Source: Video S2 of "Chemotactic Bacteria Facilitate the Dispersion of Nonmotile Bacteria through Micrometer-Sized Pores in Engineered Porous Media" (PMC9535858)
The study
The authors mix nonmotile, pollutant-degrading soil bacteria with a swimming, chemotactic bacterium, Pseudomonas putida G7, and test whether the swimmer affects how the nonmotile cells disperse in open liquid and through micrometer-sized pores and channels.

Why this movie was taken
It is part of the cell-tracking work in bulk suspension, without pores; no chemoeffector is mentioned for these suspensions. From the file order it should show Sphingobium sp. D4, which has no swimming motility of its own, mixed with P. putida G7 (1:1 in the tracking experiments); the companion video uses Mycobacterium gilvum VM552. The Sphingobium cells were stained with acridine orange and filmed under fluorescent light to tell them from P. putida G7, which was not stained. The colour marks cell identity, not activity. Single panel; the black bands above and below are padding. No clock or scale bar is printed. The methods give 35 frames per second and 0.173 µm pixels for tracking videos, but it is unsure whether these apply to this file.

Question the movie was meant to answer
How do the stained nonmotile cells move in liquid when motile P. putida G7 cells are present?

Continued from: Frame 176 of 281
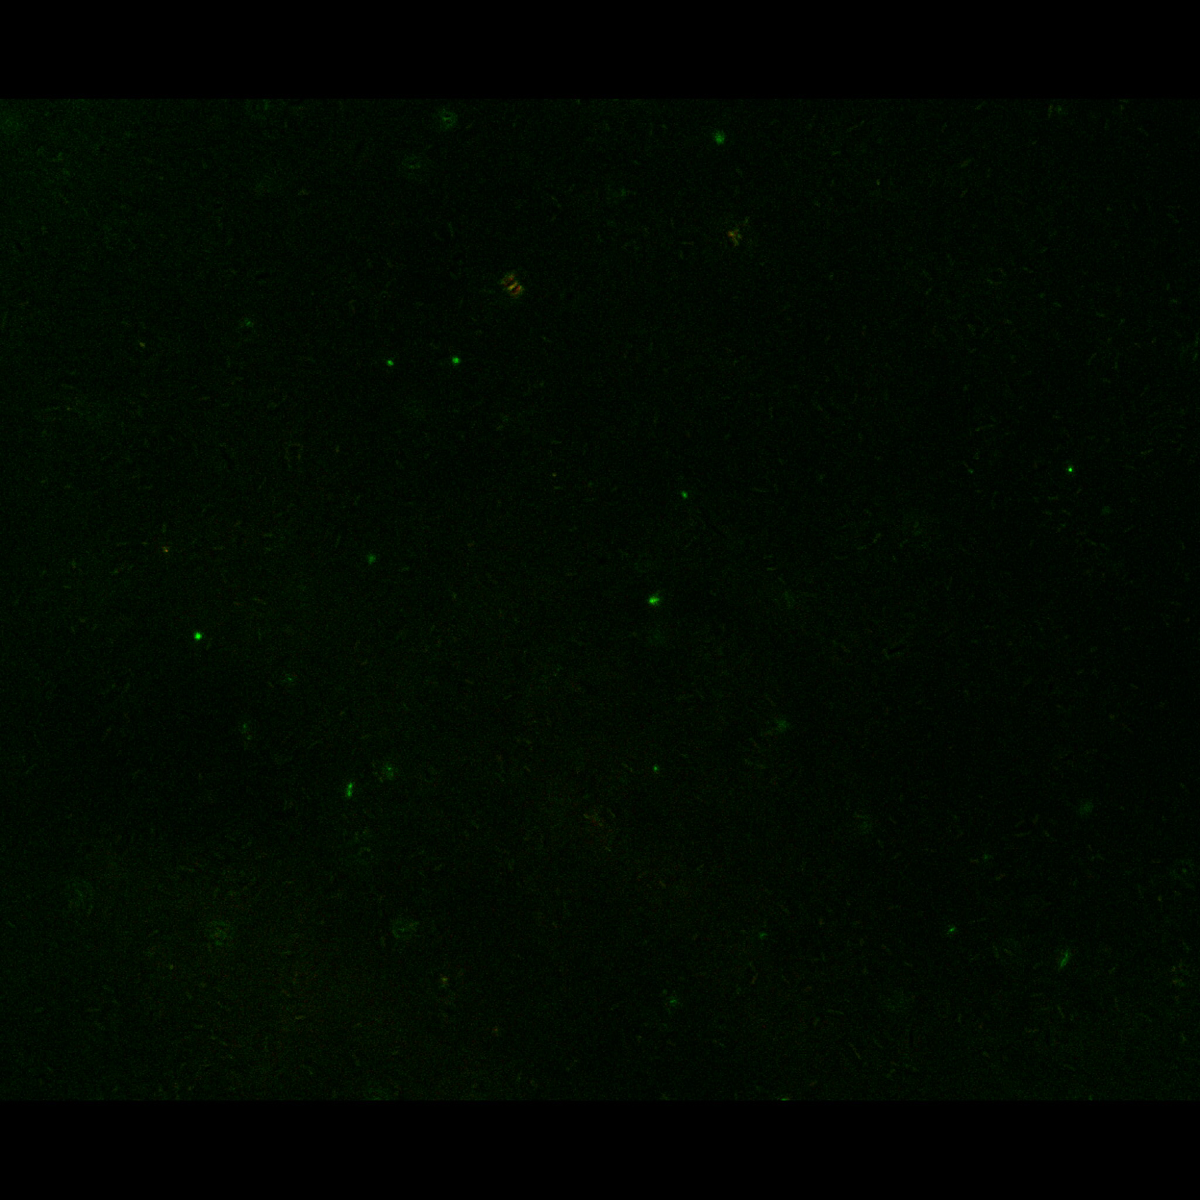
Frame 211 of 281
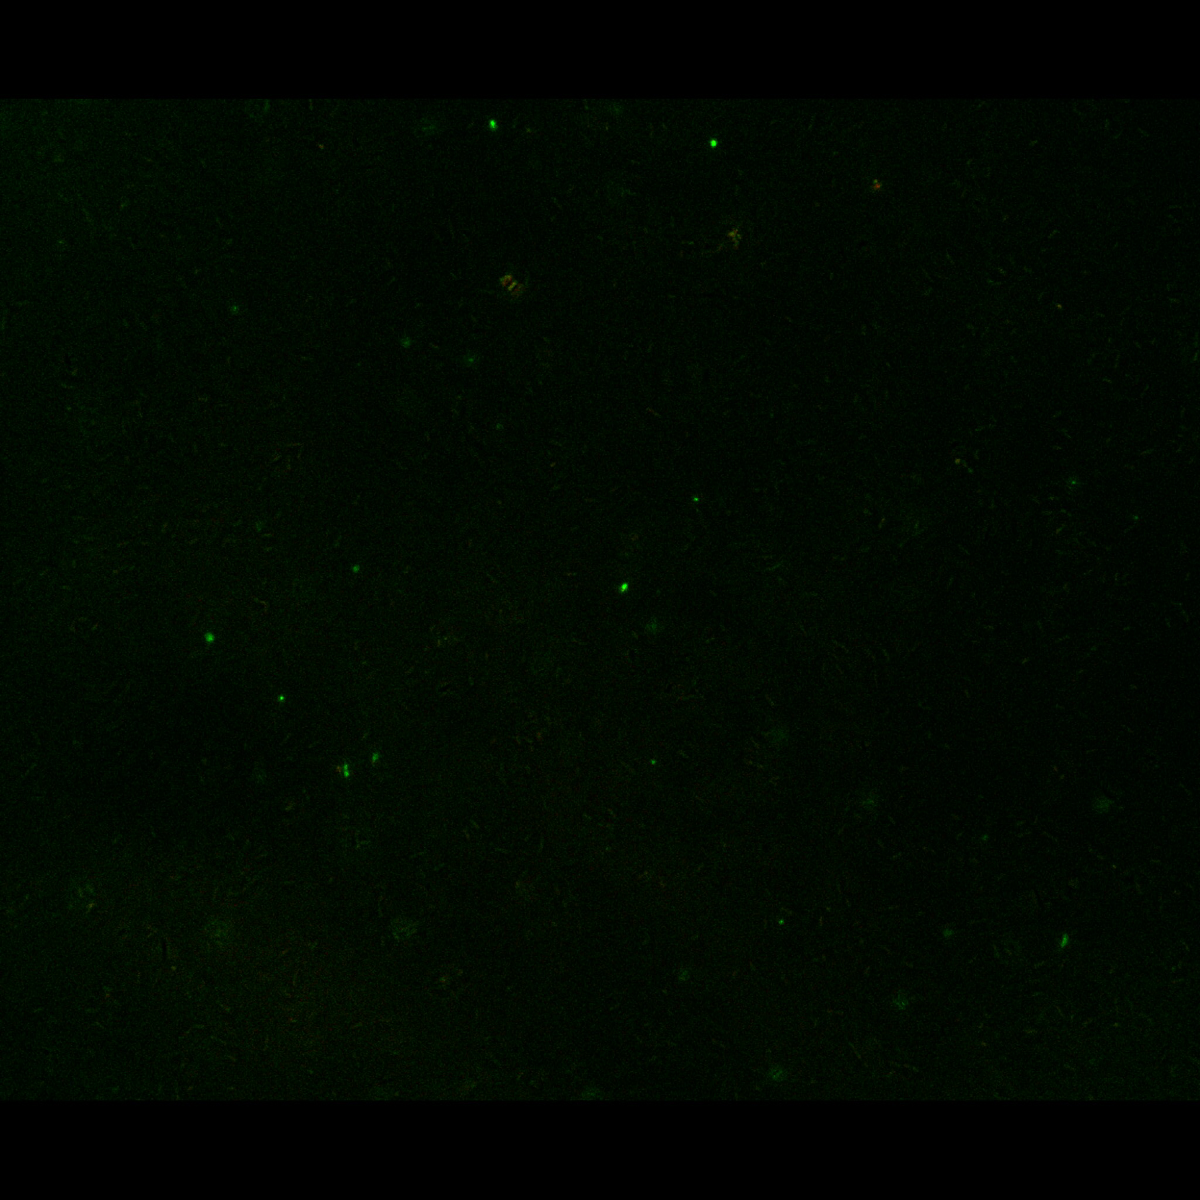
The Sphingobium cells keep drifting passively, but the central cell now behaves least like something riding a steady current. It goes from sharp to a broad blur within about six frames, then drifts left and sharpens gradually while nearby cells stay in focus. Refocusing therefore cannot explain this; a brief shove through depth by P. putida is possible, but none of the faint swimmers that cross elsewhere is seen beside it, and thermal motion or tilting could contribute.

Local contrasts also sharpen on the left. The doublet and its neighbour rise, while two cells just beside them sink, one coming into focus and blurring again as it crosses the focal plane. Opposed motion this close needs strong shear, depth-dependent flow or local stirring. A cell above them slips left, then nearly stops.

Lower-right cells mostly still rise, at about half their earlier pace, so a background current probably remains. The doublet stays joined; its neighbour nears without visible contact, and nothing suggests aggregation.

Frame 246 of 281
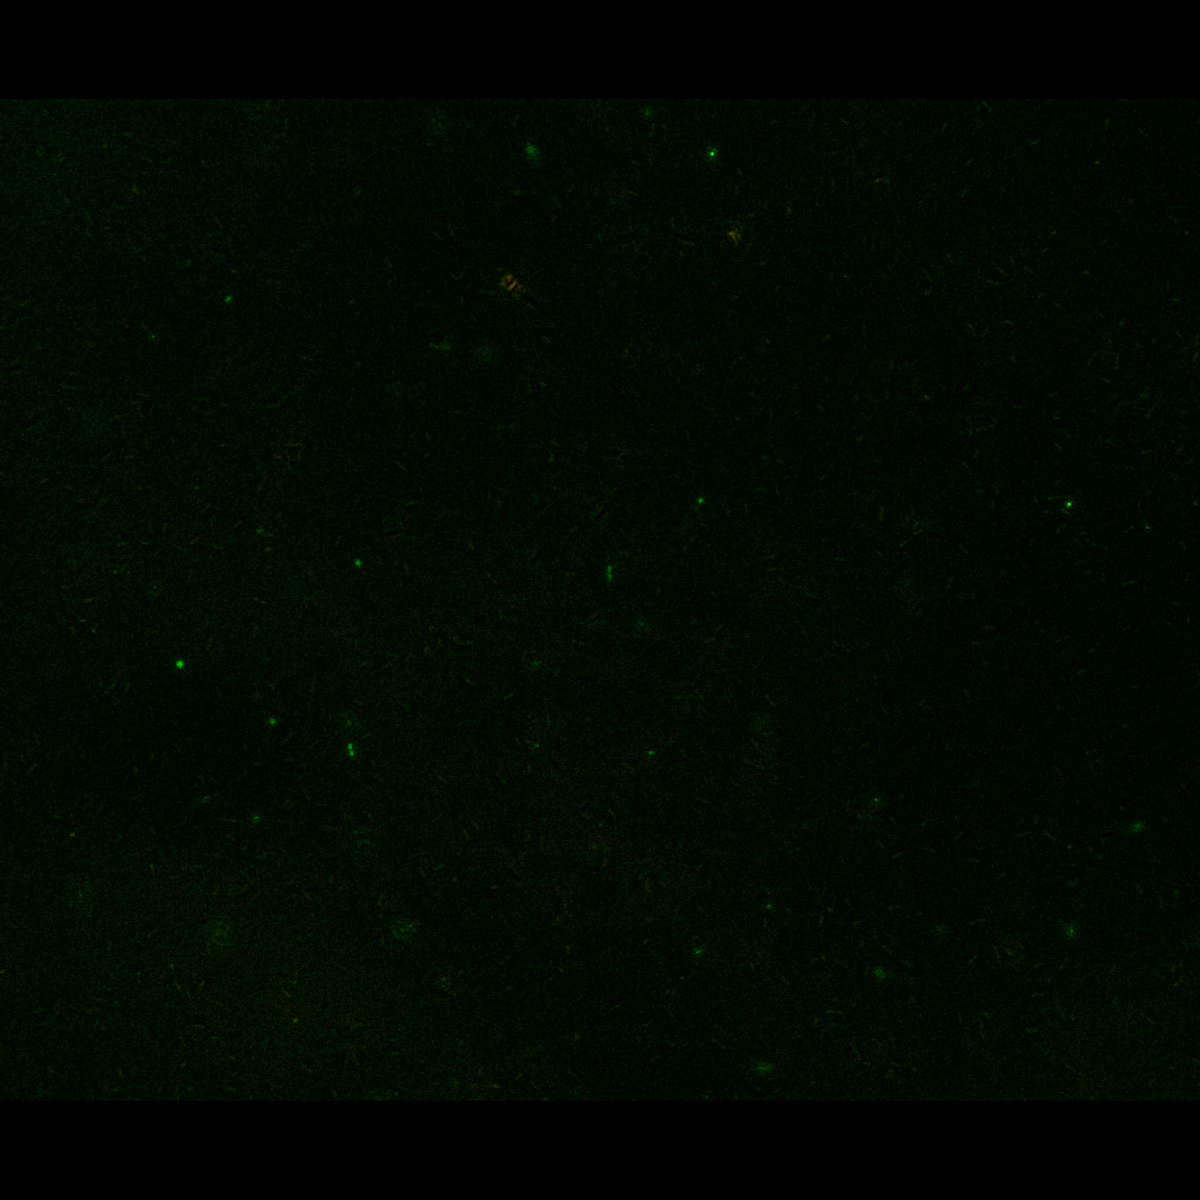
The Sphingobium cells keep being carried, and their motion through depth now reverses on a short timescale. The left-most bright cell spreads into a broad halo, then sharpens again about a dozen frames later as it slips left and down, while nearby cells stay in focus. A steady current should not carry one cell out of focus and back; passing P. putida could, though thermal motion cannot be excluded and no swimmer is seen doing it.

The central cell opens from a compact spot into a dim, two-part rod as it drifts up and left, so tilting probably contributed to the blur I suggested might be a shove.

The slow lower-right rise persists, but two cells within it converge sideways, so shared flow explains only part of the motion. One near the right edge moves right and down, most of it in a single step of about three body lengths in seven frames as it comes toward focus. Such a step is well beyond its usual pace and fits a brief local disturbance, but no swimmer touches it. Left of centre, the joined doublet still rises beside sinking cells. Its neighbour moves up past it and blurs away, confirming that they were not attached.

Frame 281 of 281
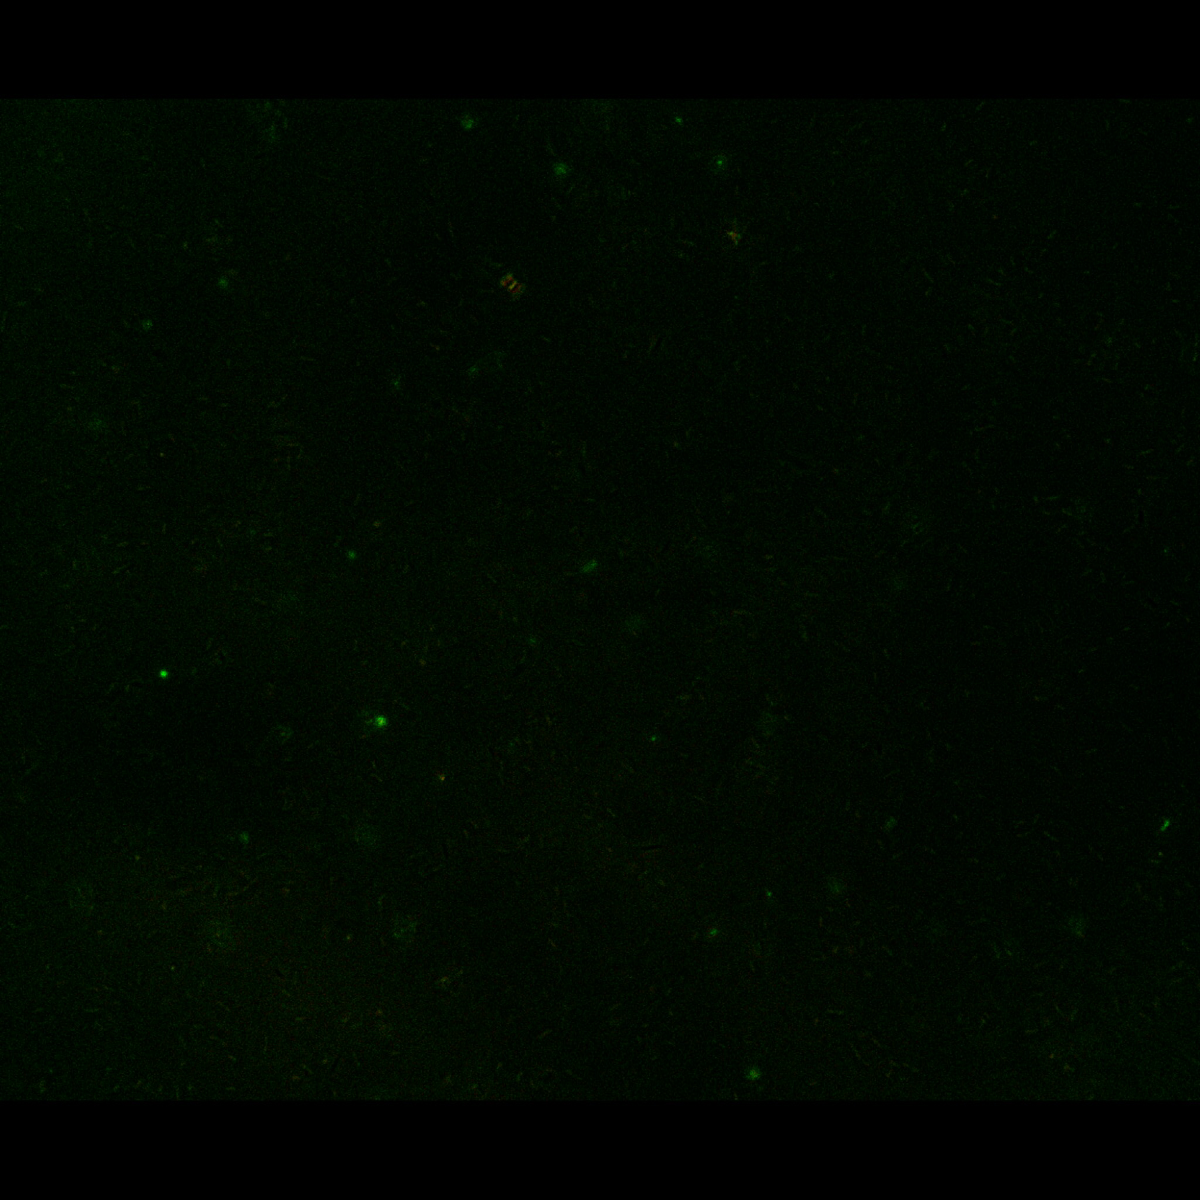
Sphingobium cells end the movie still carried passively, and the shared rise at lower right has broken up. One cell there climbs up and left by several body lengths while another above it sinks right. Across the top, several cells still drift together, right and down, so a background flow probably persists alongside local motion.

Left of centre, the joined doublet blurs and jumps upward within about six frames, stalls as a halo, then apparently shifts right and refocuses as a compact spot, perhaps end-on. The left-most bright cell stays sharp throughout. A passing P. putida could cause such stepwise motion, but the neighbour's halo overlaps this one, so identity is uncertain. The central rod turns gradually from upright toward horizontal, as rotational Brownian motion or shear could do.

Cells spread in all three dimensions without aggregating, consistent with stirring by swimmers. Without a swimmer-free control or a resolved push, this movie cannot separate that from convection and thermal motion.

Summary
Sphingobium sp. D4 cannot swim, so its cells go where thermal motion, flow or P. putida G7 takes them. At frame 1 the labelled cells are sparse and mostly single, at many depths, among several hundred faint rods. By frame 36 most of these rods prove fixed in place, probably unstained bacteria lying on the chamber wall, while a few similar bodies dart straight and fast, as swimming P. putida would. The labelled cells drift in several directions while the fixed rods stay put, ruling out stage drift alone. A probable swimmer slides along a two-part cell around frames 52 to 61, but that cell was already moving. From frames 36 to 176 the lower-right cells mostly rise together, which suggests a background current, yet some close neighbours part ways and some cells move in short bursts. From frames 176 to 246 several cells cross the focal plane, and one leaves focus and returns within about a dozen frames. By frame 281 the shared rise has broken up, while cells along the top still drift together. Cells also tumble, and no aggregates form. At 35 frames per second, which is unconfirmed, the movie would last about 8 seconds.

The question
The movie answers this partly. Over 35 frames a labelled cell typically moves about two body lengths, whereas its frame-to-frame jitter alone would give about one, so slow drift adds clearly to Brownian motion. The drift differs by place and changes pace, as in stirred liquid. Swimmers are present: at the unconfirmed 35 frames per second and 0.173 µm pixels, the ones that could be followed go at roughly 25 to 45 µm/s, a few faster, against 25 to 29 µm/s for pushing and pulling P. putida elsewhere [PMC5711944]. Only fast, straight movers were sought, so this overstates the typical speed. The movie does not show that P. putida causes the drift: the one clear close pass did not start a movement, other bursts have no visible swimmer, there is no swimmer-free comparison, and convection remains possible. Nothing suggests that Sphingobium rides attached to P. putida or clumps with it. With attached cells in focus, the view also lies near a wall, so it may not represent open liquid.

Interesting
1. Two-part Sphingobium cells stay joined while tumbling, including the left doublet from frames 71 to 246 and a lower-right pair during a close pass by a probable swimmer. They could be late-dividing cells or adhering pairs, and swimmer stirring may be too gentle to part them. I am moderately sure they are joined, but not why. Membrane dye would reveal a septum, and raising swimmer density would test the bond.

2. Individual cells make sudden steps of about two to three body lengths in seven frames, or leave focus and return while neighbours stay sharp (frames 211 to 281). In dilute swimmer suspensions elsewhere, large tracer jumps come mainly from close contacts [PMC11509676]. The steps are fairly secure but their cause is not, since out-of-focus swimmers would be missed. Three-dimensional tracking with P. putida labelled separately, and with live, flagella-less and no P. putida, would test it.

3. Some fixed bodies pivot without leaving their spot: one above the centre swings from upright to slanted between about frames 76 and 88, and a few faint rods turn more slowly. They could be cells anchored at one point, perhaps an early step in attachment, turned by flow, thermal motion or their own flagella. The turning is clear, the identity is not, because these bodies are unlabelled. Focusing on the wall with strain-specific labels would test it.

